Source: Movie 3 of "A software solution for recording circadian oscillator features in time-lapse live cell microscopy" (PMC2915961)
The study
The authors present Circadian Gene Express (CGE), an ImageJ plugin that semi-automatically tracks and outlines moving cells in long time-lapse films and measures signal, size, displacement and protein distribution.

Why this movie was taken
It is an example for the plugin's granulometry tool, which separates condensed from dispersed protein patterns. NIH3T3 mouse fibroblasts transiently express RFP-DNA ligase I, a nuclear protein that associates with DNA replication sites; a punctate pattern is taken as S phase, a dispersed one as outside it. Filming began 24 h after transfection (40x objective, RFP filter set). Single greyscale panel; the printed clock runs from 0 to 34 h. Yellow outlines, numbers and traces are software overlays marking tracked cells and their paths, not fluorescence. Each frame is rescaled separately, so brightness cannot be compared between frames. Frame interval and scale are not given in the main text.

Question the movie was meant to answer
Does the distribution of RFP-DNA ligase I within the nuclei of individual tracked cells change over time, and if so, when and for how long?

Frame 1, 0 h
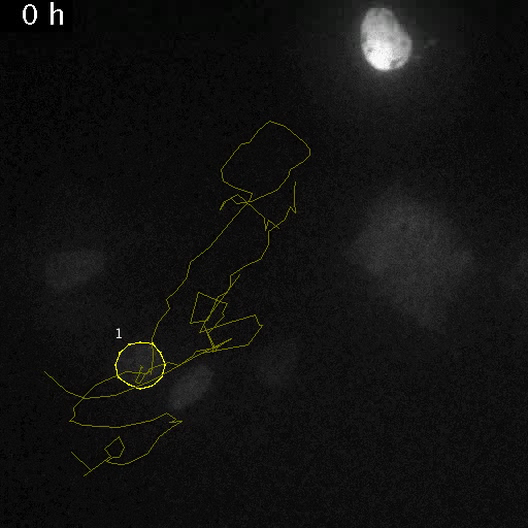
These mouse fibroblasts carry RFP-tagged DNA ligase I, the enzyme that seals the nicks between Okazaki fragments as the lagging strand is copied. Other work shows that the ligase binds the sliding clamp PCNA through its N-terminal region. During S phase it therefore gathers at clusters of active forks, as many small foci early and fewer, larger ones at late-replicating heterochromatin. Outside S phase it spreads through the nucleoplasm. The film asks when each tracked nucleus switches between these patterns, and for how long.

At the start, tracked cell 1 holds its ligase in a faint, rounded nucleus with no resolvable foci, so it reads as outside S phase. That is provisional, because so weak a signal could hide fine early-S foci, and a diffuse pattern cannot separate G1 from G2. Its faint neighbours look similarly even. One nucleus is far brighter, probably because transient transfection gave it more plasmid; its ligase fills the nucleus except for dark patches, likely nucleoli, with some uneven texture but no clear replication foci. The broad, hazy patch is larger than any nucleus and is probably an out-of-focus cell or one with signal in its cytoplasm. The path already drawn covers the whole film, so it says nothing yet about movement.

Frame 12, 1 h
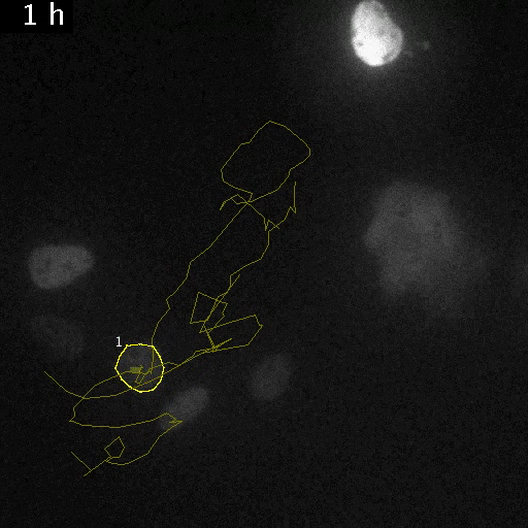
Cell 1 still shows no ligase gathered at replication sites: its nucleus stays faint and even and has hardly moved, so it still reads provisionally as outside S phase. The compact mark inside it is the tracker's trace, not a replication focus.

The neighbouring nuclei shift modestly in different directions, which fits individual fibroblasts crawling rather than the whole field drifting. The upper neighbour of cell 1 becomes brighter relative to cell 1, with a crisper border and dark, probably nucleolar, patches, while a fainter nucleus emerges below it. Newly made reporter may contribute, but their sharpening probably also reflects better focus, so this is not evidence of S-phase entry.

The broad, hazy cell draws in its far edge and becomes more compact and lobed. Its signal extends well beyond a normal nucleus, so some ligase is probably cytoplasmic; it could be a spread cell retracting or an unhealthy one. No condensed chromosomes or division are visible, so mitosis is not established.

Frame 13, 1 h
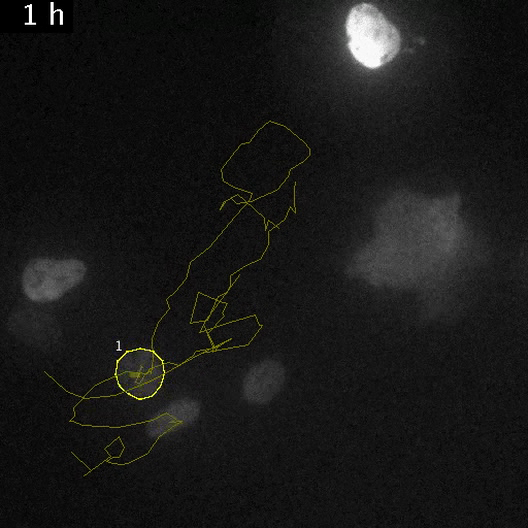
Cell 1 has not visibly recruited its ligase to replication sites in this half hour. Its faint nucleus stays rounded and nearly in place with no resolvable foci, so the non-S-phase reading remains provisional.

Its upper neighbour crawls a short way alongside it, keeping its distance, and tapers more at one end, while its ligase stays dispersed around dark, probably nucleolar, patches. In crawling fibroblasts, actomyosin and microtubule motors pull on the nucleus through LINC complexes, which could explain the change in shape without any change in cell-cycle stage. The faint nucleus beside it moves away from cell 1 and becomes less distinct, more likely from leaving focus than from losing ligase.

The broad, hazy cell reshapes fastest, losing some lobes while extending a blunt projection toward cell 1 and a sharper corner on its far side. This weakens the earlier idea of simple retraction: its margin is both pulling in and pushing out, which suggests a mobile cell with cytoplasmic ligase, although an unhealthy cell remains possible.

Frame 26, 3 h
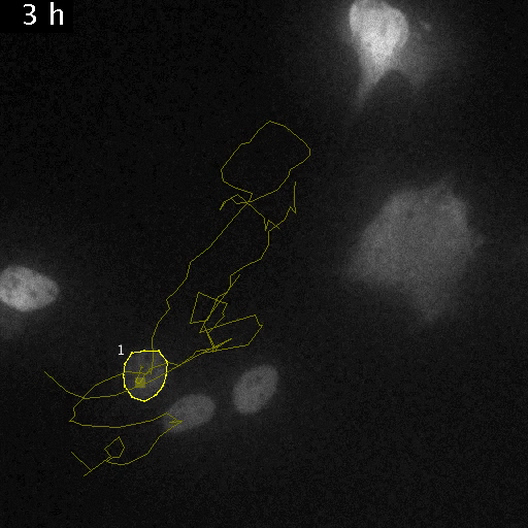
The brightest cell suddenly loses part of its nuclear ligase to the cytoplasm. The enzyme was packed inside a sharp nucleus half an hour earlier; now it fills the cell body, outlining two arms with a concave edge between them. This spill is real and not just a display effect, because the nucleus dims relative to the steady hazy cell while the arms brighten. Tagged ligase weighs well over 100 kDa, too large to diffuse out through pores, so a break in the nuclear envelope is the leading guess, although active export over half an hour cannot be excluded. The nucleus stays distinct and brighter than the cytoplasm, which fits a local rupture better than full breakdown at mitotic entry. Cell death remains possible.

The hazy cell keeps ligase throughout its body while its margin reshapes, so its long-lasting state is harder to explain by mitosis.

Cell 1 narrows slightly and still forms no resolvable foci. The upper neighbour moves away from it with dispersed ligase around dark patches, and the two nuclei below become clearer and closer together, also without foci.

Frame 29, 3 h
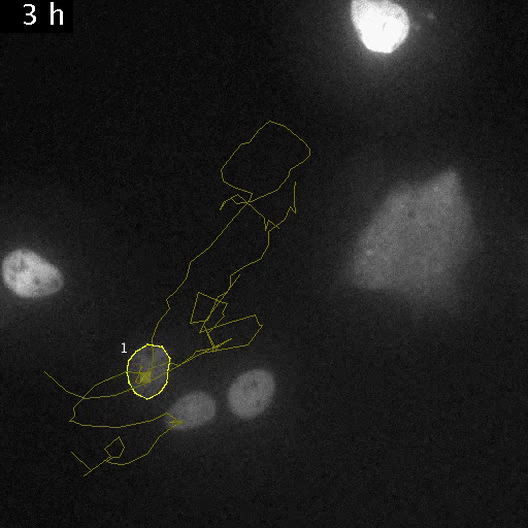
The brightest cell puts its ligase back into the nucleus within half an hour. The cytoplasmic arms are gone and a single sharp, smooth nucleus stands in the same place. This is a real return: the nucleus regains its brightness while the hazy cell is still plainly visible. The nucleus reappears at a similar size with no daughter in view, so a brief envelope rupture fits well. In other migrating cells, ESCRT-III reseals such holes (PMC8657813), and importins then reload proteins bearing nuclear-import signals, as ligase I does; in lamin-deficient mouse fibroblasts the faster ruptures refill with a half-time near 13 minutes (PMC4962089). The quick recovery also argues against death. The nucleus is saturated, so its foci cannot be judged.

The hazy cell still shows no nuclear concentration while it draws in one projection and sharpens a corner. Cell 1 and its neighbours keep ligase dispersed, around dark patches where resolvable, with no S-phase switch.

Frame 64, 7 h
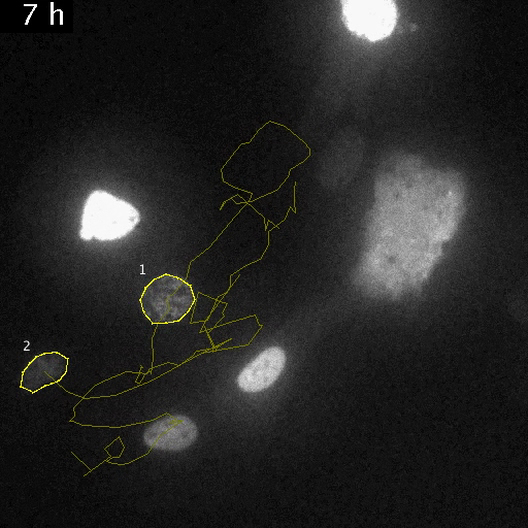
Cell 1 is probably entering S phase. Its ligase stayed nearly even until 6.5 h, then by 7 h gathered into irregular bright patches across a slightly larger, rounder nucleus, as expected if the ligase is binding clustered forks. Sharper focus or nuclear flattening could add texture, so the switch needs to persist to be convincing. The nucleus also leaves its resting place and migrates toward its bright upper neighbour.

Ligase leakage proves recurrent. The brightest cell repeatedly fills its cytoplasm while its nucleus stays visible, then recovers; the upper neighbour and the lower right-hand cell each do so once. This strengthens repeated envelope rupture and repair over mitosis. The upper neighbour also keeps a small nuclear bleb after its leak, perhaps where the lamina is weak. It then brightens strongly relative to cell 1, probably through re-import plus new reporter synthesis.

Cell 2 crawls in from the edge, faint and without clear foci; it is probably the faint nucleus that drifted out there at 2–3 h. The hazy cell retracts a thin tail, still without nuclear concentration.

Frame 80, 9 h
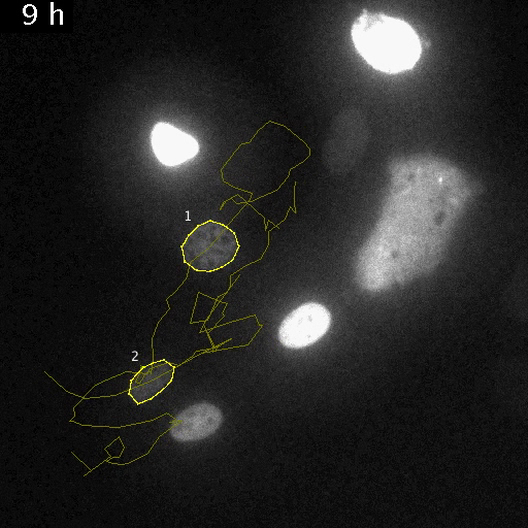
Cell 1 keeps a mottled ligase pattern for about two hours, so the texture is more than a momentary focus change. However, its bright patches soften after the early part of the interval, leaving a finer mottling around dark gaps, probably nucleoli or ligase-poor chromatin. S phase remains plausible, perhaps with finer forks, but discrete foci are still lacking. The nucleus enlarges slightly while migrating steadily onward.

The upper neighbour leaks ligase again at 8 h, briefly filling its cytoplasm, then recovers within half an hour. With its nucleus dimmed, dark nucleoli show in otherwise dispersed ligase, arguing against late-S clusters. The brightest cell leaks over the same period but for longer, still filled at 8.5 h, and recovers by 9 h with a ragged protrusion on its nucleus, probably a weak, blebbed envelope site. The lower right-hand nucleus refills too, now outshining the hazy cell, as expected of re-import after its leak.

Cell 2 crawls quickly inward without foci. The hazy cell elongates around dark, perhaps vacuolar, spaces.

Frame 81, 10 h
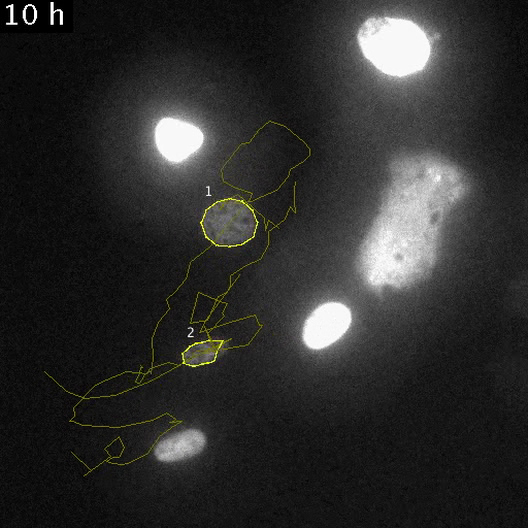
Cell 1 keeps its ligase in a mottled pattern for about a third hour, with small bright patches around dark gaps while its nucleus migrates on toward the upper neighbour. Persistence during steady movement favours real nuclear organisation over a passing focus change. S phase remains plausible but unproven, because discrete foci are still missing.

Cell 2 deforms most: its nucleus travels quickly, loses much of its projected area and tapers at its leading end. Cytoskeletal pulling, or the nucleus tilting or thickening, probably explains this. Its slightly brighter, uneven interior fits the same ligase packed into a smaller projection, so it is not evidence of S-phase entry.

The nucleus below cell 2 backs away and narrows into a bean shape, with its ligase still dispersed. The brightest cell's ragged protrusion settles into a dimmer, mottled cap, perhaps a healing weak site, and no cytoplasmic filling is apparent now. The hazy cell gains bright granules at one corner, possibly ligase aggregates or lysosomes, favouring stress over mitosis.

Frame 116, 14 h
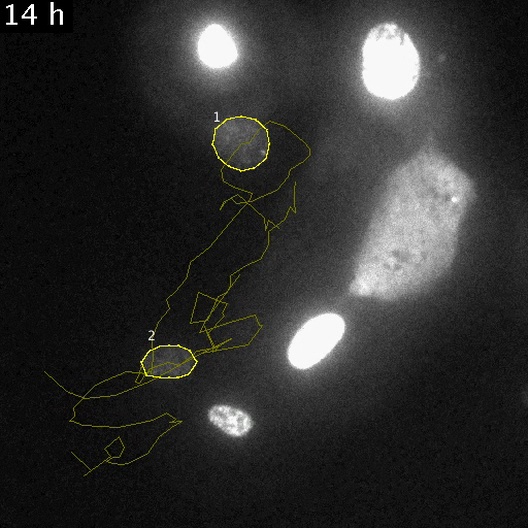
The nucleus below cell 2 makes the film's sharpest switch so far from even to clumped ligase. It was even at 10 h, broke into bright clumps around dark gaps by 10.5 h, and is still clumped at 14 h. Persistence for three and a half hours while it migrates argues against a focus change or brief prophase condensation, so S phase is plausible. The clumps form a mesh rather than separate spots, closer to cell 1's earlier mottling than to the few large foci expected of late S phase, so early or mid S phase is at least as likely. The nucleus also shrinks by about a quarter and brightens, so stress-induced compaction remains possible without PCNA or DNA labelling.

Cell 1 loses its coarse mottling by about 11–12 h, either because fine forks blur into an even signal or because that texture was not replication. It then gains a small spot near the nuclear rim by 13.5–14 h, which could be a first larger focus or an aggregate.

Cell 2 reverses direction, and its nucleus re-expands into an even oval, supporting temporary deformation. The brightest nucleus elongates and keeps its mottled cap, with no obvious new leak. The hazy cell broadens, still without nuclear concentration.

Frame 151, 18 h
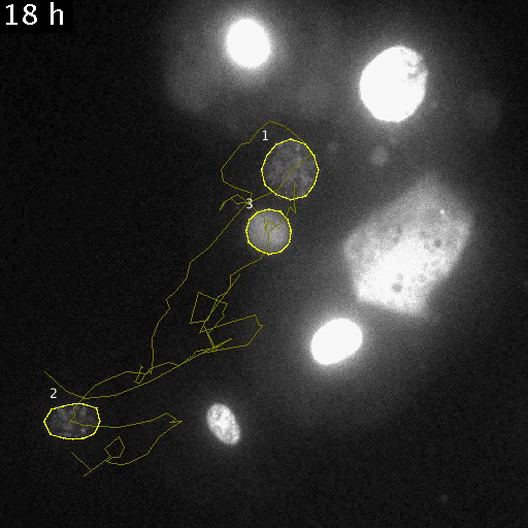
Cell 1 now gives its most convincing S-phase pattern. The rim spot is joined by several discrete ligase foci by 15 h; these become numerous and bright across the nucleus at 16–17 h, then soften into faint mottling by 18 h. Foci this coarse probably mark mid-to-late forks clustered in heterochromatin; in mouse cells early S phase shows dense small foci and late S phase a few large peripheral ones (PMC12134209). The rim spot was therefore probably an early member of this set, and the 7–10 h mottling may have been finer, earlier replication. The softening does not show that S phase is over, because the texture stays about twice as strong as in the even nucleus of 12–13 h; nuclear tilt or focus could contribute.

Cell 2 moves outward, then its even ligase gathers into small patches around dark gaps from 17 h, a provisional S-phase entry. The clumped nucleus below it loses contrast, partly because it is near saturation.

Cell 3 becomes distinct beside cell 1 by 15.5 h, where only faint, diffuse patches lay half an hour earlier; it rounds up and keeps its ligase dispersed. Re-import after a leak, new expression, a focus change or recent division could explain its appearance, but no mitosis is visible. The hazy cell briefly extends an arm toward it, then withdraws.

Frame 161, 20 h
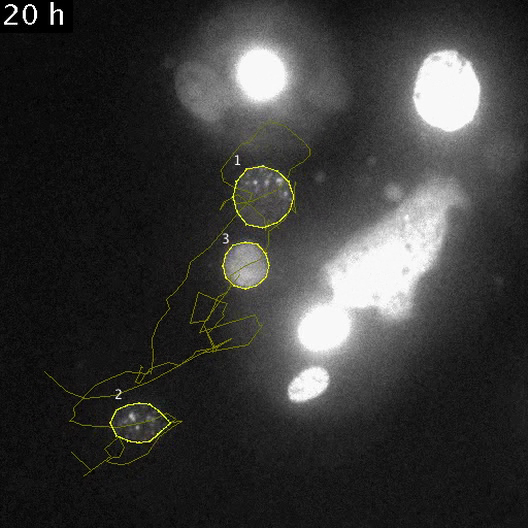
Cell 1 is still replicating DNA. Its ligase stays faintly mottled at 19 h, then gathers into many discrete foci by 19.5 h, and by 20 h only a few bright ones remain, mostly in one half of an otherwise even nucleus. Fewer, coarser foci fit late S phase, with forks concentrated in remaining heterochromatin, although nuclear tilt could hide others. The return of foci suggests that the 18 h fading was partly a focus or tilt effect.

Cell 2's patches sharpen into bright foci as it turns back and migrates inward, strengthening its S-phase reading. Cell 3 travels beside cell 1 with its ligase still dispersed, so their different patterns point to different cell-cycle states.

The previously clumped nucleus crawls quickly to the lower right-hand nucleus, keeping some dark gaps. The upper neighbour's nucleus briefly becomes lobed, then rounds again, without obvious leakage. The hazy cell narrows and extends a hooked tip, still without nuclear concentration.

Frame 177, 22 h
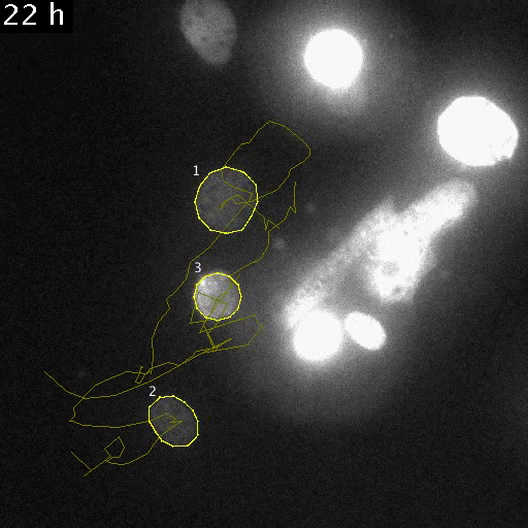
Cells 1 and 2 both disperse their ligase, as expected if their last clustered forks finish and the enzyme leaves chromatin. Cell 1 loses its few foci abruptly between 20 and 20.5 h and stays nearly even through 22 h, so its discrete foci lasted from about 14 h to 20 h. Its nucleus keeps its size as the foci go and is now about 60% larger in outline than at 6–7 h, which fits a cell that has been copying its DNA. A neighbouring nucleus sharpens as those foci vanish, so a focus shift may have exaggerated the speed. Cell 2 fades more gradually, keeping weak foci to 21.5 h before becoming nearly even at 22 h. Its roughly five-hour pattern may capture only part of S phase, because fine early foci could be missed; in HeLa cells, the late-S pattern alone lasts about four hours (PMC3447815).

Cell 3 instead becomes uneven from 21 h, with a bright patch at its rim by 22 h; this could be S-phase entry, a nuclear fold or an aggregate.

The hazy cell stretches a long arm toward the lower right-hand nucleus around a ligase-poor gap. Its round dark inclusion is smaller than neighbouring nuclei, probably a vacuole, which favours stress.

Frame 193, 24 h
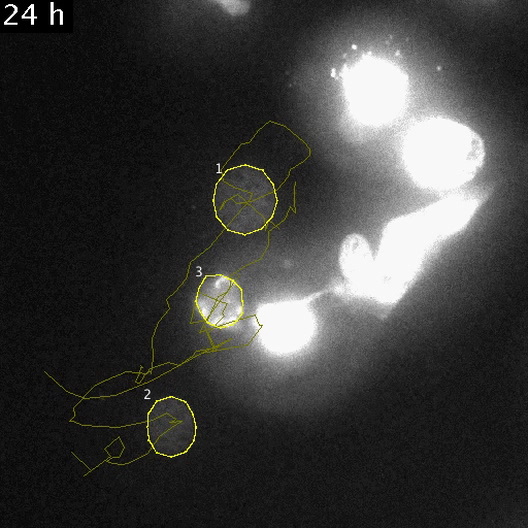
Cell 3 is probably in S phase. Its single rim patch is joined by several bright ligase clusters during the 23 h period, and by 24 h coarse clusters sit around the nuclear edge over an uneven interior. Multiple clusters weaken the fold or lone-aggregate explanations and fit forks grouped in heterochromatin, though their changing positions suggest nuclear rotation or turnover of sites. Cells 1 and 2 stay nearly even, which supports their exit from the resolvable S-phase pattern and argues against a field-wide focus change.

The hazy cell withdraws its broad arm to a thin strand and compacts, probably by actomyosin contraction; its thicker body would also look brighter. The previously clumped nucleus travels away from the lower right-hand nucleus to this cell's flank, still showing dark gaps.

The upper neighbour accumulates small ligase-bearing spots outside its nucleus, clearest by 24 h. These are probably lysosomes or aggregates of excess reporter rather than replication sites. The brightest nucleus keeps its mottled cap without an obvious leak.

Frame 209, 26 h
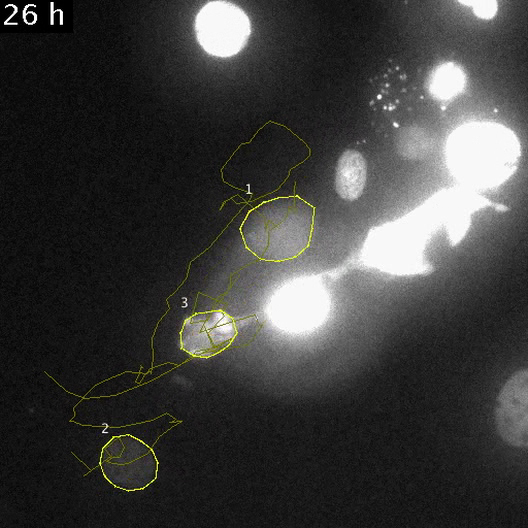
Cell 1 is probably entering mitosis. Its large, even nucleus narrows by about a quarter with a sharper edge by 25.5 h, then at 26 h ligase fills a wider, softer-edged, featureless area, as expected if the cell rounds and the nuclear envelope opens, about six hours after its foci dispersed. Neighbouring glare could exaggerate this, and no chromosomes are resolved. Cell 2 stays even.

The upper neighbour probably begins to die. Its ligase-filled nucleus blurs into a broader bright mass at 24.5 h, becomes a compact round body little more than half its former width by 25 h, and stays compact at 26 h. The cytoplasmic granules left behind suggest stress. Mitotic rounding is possible, but no matching daughter appears; the faint patch beside it was already there before the collapse and is probably another cell. A second, untracked cell at the field edge fills with ligase, draws in spiky margins and rounds into a bright sphere by 25.5 h, which fits either mitotic rounding or detachment before death.

Cell 3 keeps coarse ligase clusters as it moves against the lower right-hand nucleus and away again, extending its probable S phase to about five hours. The previously clumped nucleus leaves the hazy cell's flank and loses its large dark gaps, leaving fine grain. Its clumping lasted about 14 hours, long for one S phase, so stalled replication or stress remains possible. The hazy cell keeps its strand while pushing out a lobe and thin tail.

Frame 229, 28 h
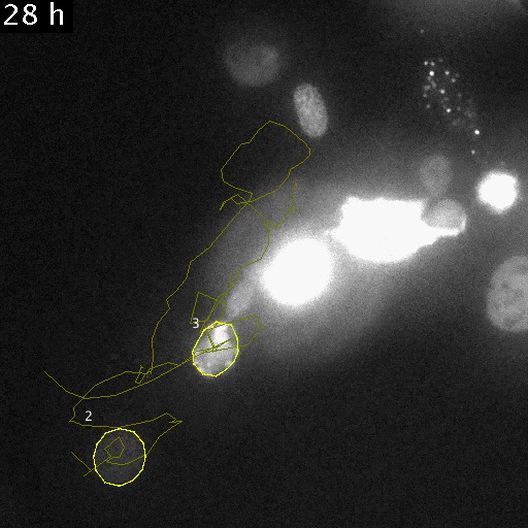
Cell 1 very probably divides. Its broad, even signal is gone at 26.5 h, and small ligase-bearing bodies replace it: a lobed one on one side of its former place and a second on the opposite side, against the fine-grained oval nucleus. Through 27 h the first is two small touching ovals, so these may be the two sisters, or one daughter with two nuclei if the other body is the sister. A half-hour gap between images hides chromosome separation. Division about six hours after its foci dispersed would make that even phase G2. The touching pair then slides beside the lower right-hand nucleus and becomes hard to separate from its glare.

The rounded cell at the field edge disappears between 26.5 and 27 h, leaving only a faint nucleus of ordinary size. So sudden a loss of ligase fits detachment or lysis, although division with daughters leaving the plane is possible. The brightest nucleus moves out of the field by 28.5 h, uncovering a compact body that is probably the upper neighbour's.

Cell 3 keeps coarse clusters that change arrangement and end with one dominant patch, consistent with late replication of heterochromatin about seven hours after its texture appeared. Cell 2 remains even and undivided. The hazy cell contracts into a bar, losing its strand, probably through actomyosin pulling. The cytoplasmic granules string out toward the compact body, suggesting that a living cell may carry them and weakening the earlier death reading.

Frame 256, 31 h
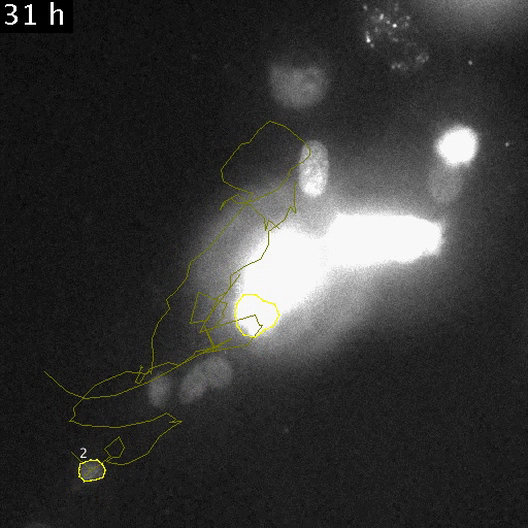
Cell 2 divides. It kept an even ligase pattern in a large nucleus until 30.5 h; at 31 h that nucleus is gone and ligase is spread through faint patches on opposite sides of its former place, and by 31.5 h a small, bright, even nucleus stands at each side, as expected when the nuclear envelope opens, the cell splits and each daughter re-imports its ligase. Chromosomes are not resolved, but both steps fall within one hour. About nine hours between dispersal of its foci and this division fits a long G2 followed by mitosis; in HeLa cells G2 takes about two hours (PMC3447815).

Two more small, even nuclei, touching each other, emerge from beside cell 3 and are probably the pair left by cell 1, strengthening its division reading, but the glare breaks their track.

Cell 3 keeps several coarse ligase clusters into the 30 h period, then moves against the lower right-hand nucleus, where saturation hides any end of S phase.

The hazy cell trails a thin fibre, tapers, then blunts its end, so it still contracts actively. The cytoplasmic granules move apart from the compact body, weakening the idea that one cell carries both; that body stays round without dividing, which argues against mitosis.

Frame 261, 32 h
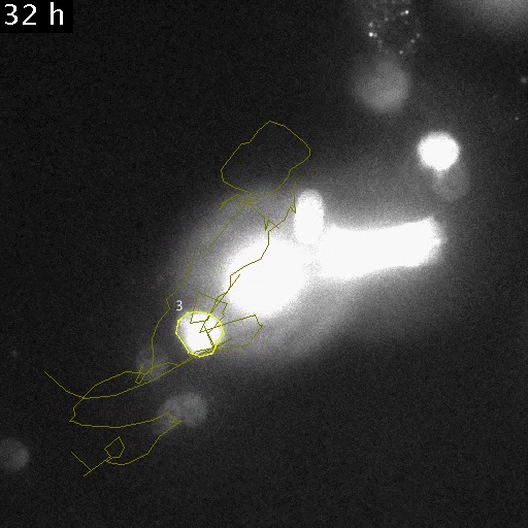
Cell 3 crawls clear of the lower right-hand nucleus as a single rounded, undivided nucleus packed with ligase. Its centre remains saturated, so the end of its S phase is still unresolved; the smooth look does not show that foci have dispersed.

Cell 2's probable daughters move apart: the tracked small nucleus migrates outward, probably becoming the faint, even one at the field edge, while the single small nucleus goes the other way, toward cell 3, and dims. The closely paired small nuclei move together and overlap with dispersed ligase, as expected of sisters in early G1, although one cell holding two nuclei would look the same.

The fine-grained oval nucleus reaches the hazy cell without regaining dark gaps, supporting completed replication; much of its added brightness is probably neighbouring glare. The hazy cell narrows at its middle and flares at its far end, as if contracting against remaining adhesions.

The compact body stays round and undivided about seven hours after the upper neighbour collapsed, if the two are the same. Such a long arrest favours a condensed, dying nucleus over normal mitosis.

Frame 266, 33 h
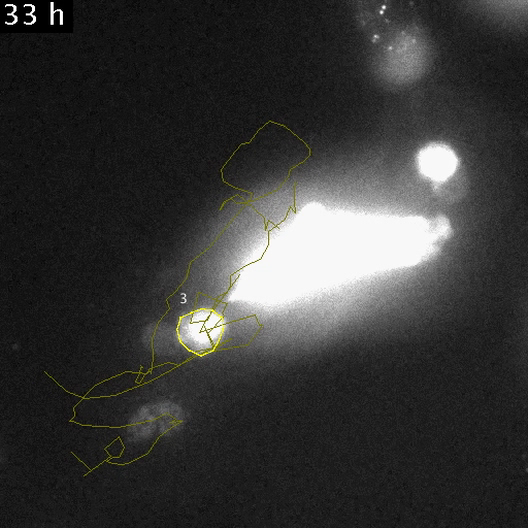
The lower right-hand cell has probably leaked ligase into its cytoplasm again. Its large round nucleus loses its outline within one recording step, and a saturated wedge, pointed beside cell 3, now joins its place to the oval nucleus and the hazy cell. The hazy cell spreading across its neighbours, or fusing with them, could look similar, because saturation hides any boundaries. The hazy cell's far end becomes knobbly, probably blebbing under contractile stress.

Cell 3 is less saturated and still uneven, with ligase densest toward its upper side, so completion of S phase remains unproven. The paired small nuclei migrate outward and now show dark gaps. These may be nucleoli coming into focus in G1, so they do not establish S-phase entry. Cell 2's probable nucleus has left the field.

The cytoplasmic granules now overlap the rim of the migrating faint nucleus, so that living cell may carry them. The compact body remains undivided, still favouring death.

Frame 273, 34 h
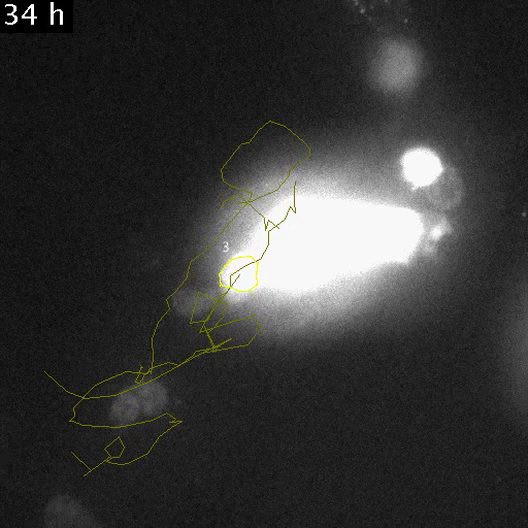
Cell 3 ends the film without a readable exit from S phase. Its ligase stays densest toward its upper side at 33.5 h, then the nucleus moves against the bright mass, where saturation hides any foci. Resolvable foci therefore lasted about six hours in cell 1 and nearly five in cell 2, but cell 3 gives only a start near 21 h and no firm end.

The bright mass first draws in its pointed side and rounds up, as expected of cortical contraction, without restoring a separate nucleus. Knobs at the hazy cell's far end pull apart into small bodies, probably blebs or fragments, favouring stress.

The paired nuclei now show as two distinct ovals with dark gaps and travel outward together, still touching, as early-G1 sisters or a binucleate cell would. A faint nucleus entering at the field edge is more likely another cell than cell 2's daughter, because it is larger than that small nucleus was and one already lay at this edge before cell 2 divided.

The cytoplasmic granules part from the faint nucleus, weakening the idea that its cell carries them. The compact body stays undivided beside a clearer, faint, probably separate nucleus.

